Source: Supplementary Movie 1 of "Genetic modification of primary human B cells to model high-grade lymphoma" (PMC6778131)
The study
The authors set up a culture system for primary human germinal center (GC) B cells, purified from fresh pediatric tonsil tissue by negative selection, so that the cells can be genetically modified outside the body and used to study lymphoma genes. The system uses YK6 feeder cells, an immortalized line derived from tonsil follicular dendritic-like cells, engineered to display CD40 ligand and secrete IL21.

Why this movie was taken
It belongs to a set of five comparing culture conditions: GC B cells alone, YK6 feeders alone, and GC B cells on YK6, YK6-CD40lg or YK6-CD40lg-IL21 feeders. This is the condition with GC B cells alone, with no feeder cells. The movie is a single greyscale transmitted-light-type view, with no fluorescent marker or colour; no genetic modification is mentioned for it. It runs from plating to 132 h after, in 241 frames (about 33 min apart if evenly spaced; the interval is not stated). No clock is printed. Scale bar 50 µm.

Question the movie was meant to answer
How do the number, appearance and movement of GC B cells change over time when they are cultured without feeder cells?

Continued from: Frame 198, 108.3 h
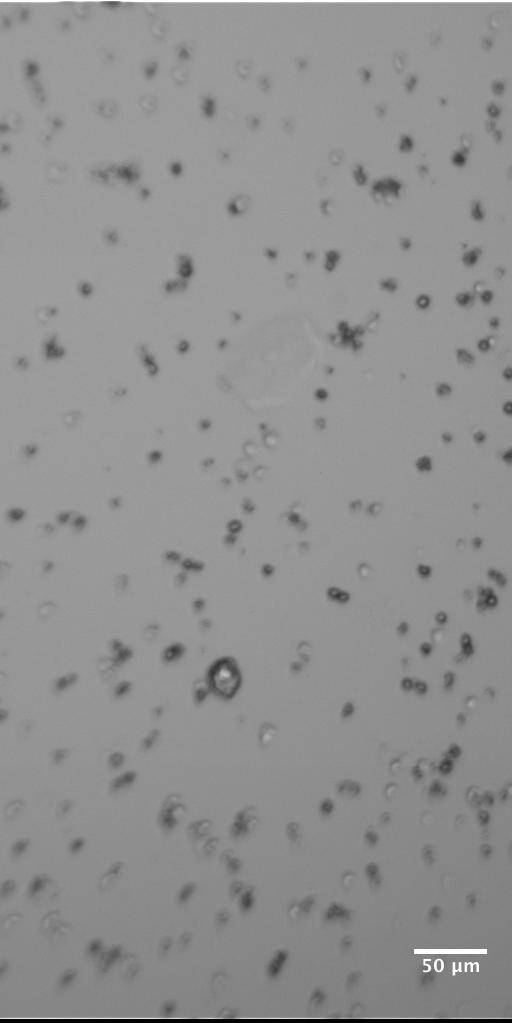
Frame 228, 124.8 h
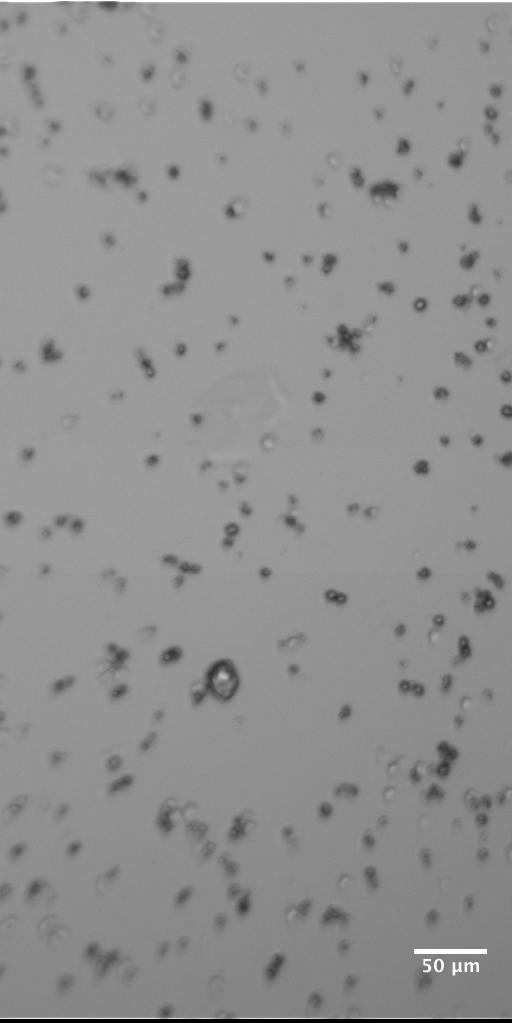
Movement is winding down at about five days, as the last live cells settle among B cells that are mostly fixed and probably dead. The stromal-like cell moved about 40 µm down and left by 111.1 h, roughly 0.25 µm/min, then stayed put through 124.8 h with a similar spread shape. Its retraction at 108.3 h was thus the start of a real relocation. Keeping its spread form suggests the cell is still attached and perhaps alive, but pausing.

Pale, round cells were still changing place until about 116.6 h. Two left the group below the stromal-like cell by 113.9 h. One probably moved 40–50 µm per interval toward the macrophage-like cell and joined a small group there by 116.6 h, though its identity is uncertain. That group then stayed in place, drawing into an elongated form by 122.1 h. Failing energy supply in the last crawlers could explain this quieting, but so could arrest on contact.

I see no clear division or engulfment; corpses persist and the macrophage-like cell remains inert.

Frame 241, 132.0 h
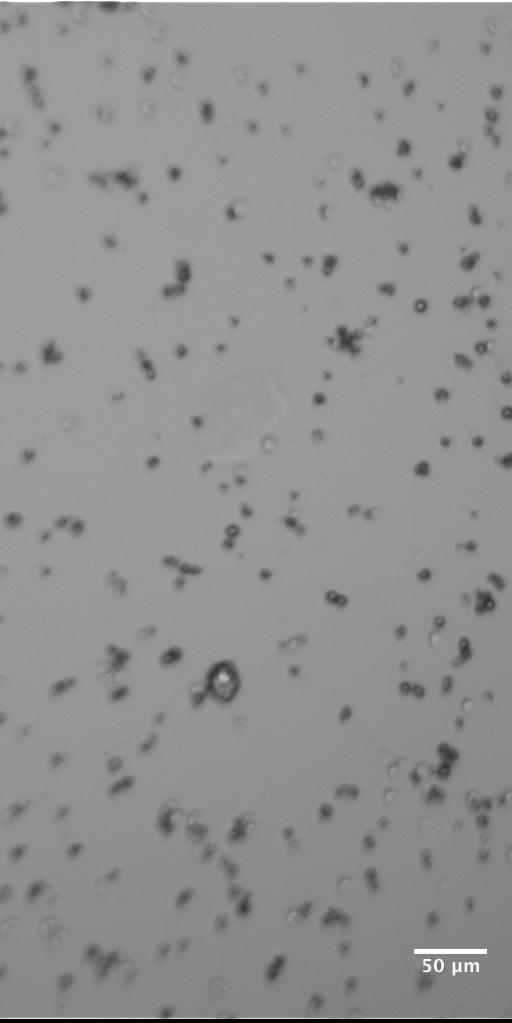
The culture has come almost to a standstill: over these last 7 h nearly every B cell, singly or in a knot, kept its place and form, and I can find no cell that clearly crawled. The elongated group near the macrophage-like cell, which had gathered by 116.6 h, stayed fixed too, so its arrest is lasting. This fits B cells that have run out of survival signals and energy, though immobility alone does not prove death and there is no viability marker.

The stromal-like cell keeps its thin, spread shape with at most slight changes at its margin. It has now been parked for about 20 h, which makes my "pausing" reading less secure: it may be quiescent, or dead but still attached.

The macrophage-like cell remains inert. Bodies persist without visible clearance, so counting them overstates survival. Across the frames I followed, B cells without feeders shrank, darkened and stopped moving one by one, with no clear division.

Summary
Germinal center B cells depend on outside signals, chiefly CD40 ligand and IL21 from T cells, and are known to be primed for apoptosis. Without feeders, these cells ran down one by one. At 0 h most were round, smooth and often single, and in the first 4 h about 60% changed place each half hour. By 12–29 h they were smaller and gathering into knots, with roughly 45% falling to 30% still crawling and swapping partners. By 39–56 h most were stationary, and individual cells darkened at different times beside unchanged neighbours. Some fixed cells were swollen and dark-rimmed by 64–72 h, probably as membranes failed. By 103 h only a few bodies moved; a late burst of fast movement began at about 104 h and faded by about 117 h. By 132 h almost nothing moved.

A macrophage-like cell crawled until about 38 h, turned dark and knobbly by 50.6 h, and probably died. A spread stromal-like cell outlasted it and relocated as late as 108–111 h, without evident rescue of the B cells. A second, thinner spread cell crawled away after about 72 h. I saw no clear division or corpse clearance.

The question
The movie answers this partly. Appearance and movement are clear: cells go from smooth, round and mostly motile (0–4 h), to small, clumped and partly motile (29.1 h), to increasingly dark and fixed (56.1 and 107.8 h), to nearly still (132 h). Defocus exaggerates the final darkness, but the sharper 107.8 h frame already shows the change.

Separate bodies fall by roughly a quarter by 57 h and a third by 106 h, with no visible expansion. Clumping, field shifts and migration across the frame edge prevent an exact count, and persistent corpses make survival look better than it is. Without a viability marker, I cannot date death or give a surviving fraction. The companion movies give the contrast at 132 h: with plain YK6 mainly small, dark bodies remain, with YK6-CD40lg there are clumps of larger cells, and with YK6-CD40lg-IL21 larger, bright B cells fill the field.

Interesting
A few bodies moved fast very late: one dark body travelled about 170 µm between 104.5 and 106.7 h, and a dark pair probably jumped about 65 µm in half an hour near 82 h. A resistant lymphocyte, such as a memory-like B cell or contaminating T cell, may be towing corpses. I am confident of the 104–107 h movement, but not of the carrier. Live staining for CD3, CD19 and CD38 with a viability dye would test this.

The macrophage-like cell toured B-cell groups without visible engulfment, then probably died by about 50 h. A tingible-body macrophage is a tempting guess, but in mouse germinal centers these cells stay in place and catch fragments with processes (PMC7614509), whereas this cell crawled well over 200 µm. Another myeloid cell, or a tingible-body macrophage behaving differently on plastic, is possible. Confidence is moderate for death and low for identity. CD68 or MERTK staining and a pH-sensitive corpse dye would help.

The stromal-like cell persisted, yet B cells at its edge fared no obviously better. It may provide adhesion without enough CD40 ligand or IL21. I am fairly sure of its persistence, but one cell cannot show lack of support. Annexin V imaging against distance from many such cells, with and without added CD40 ligand and IL21, would test it.

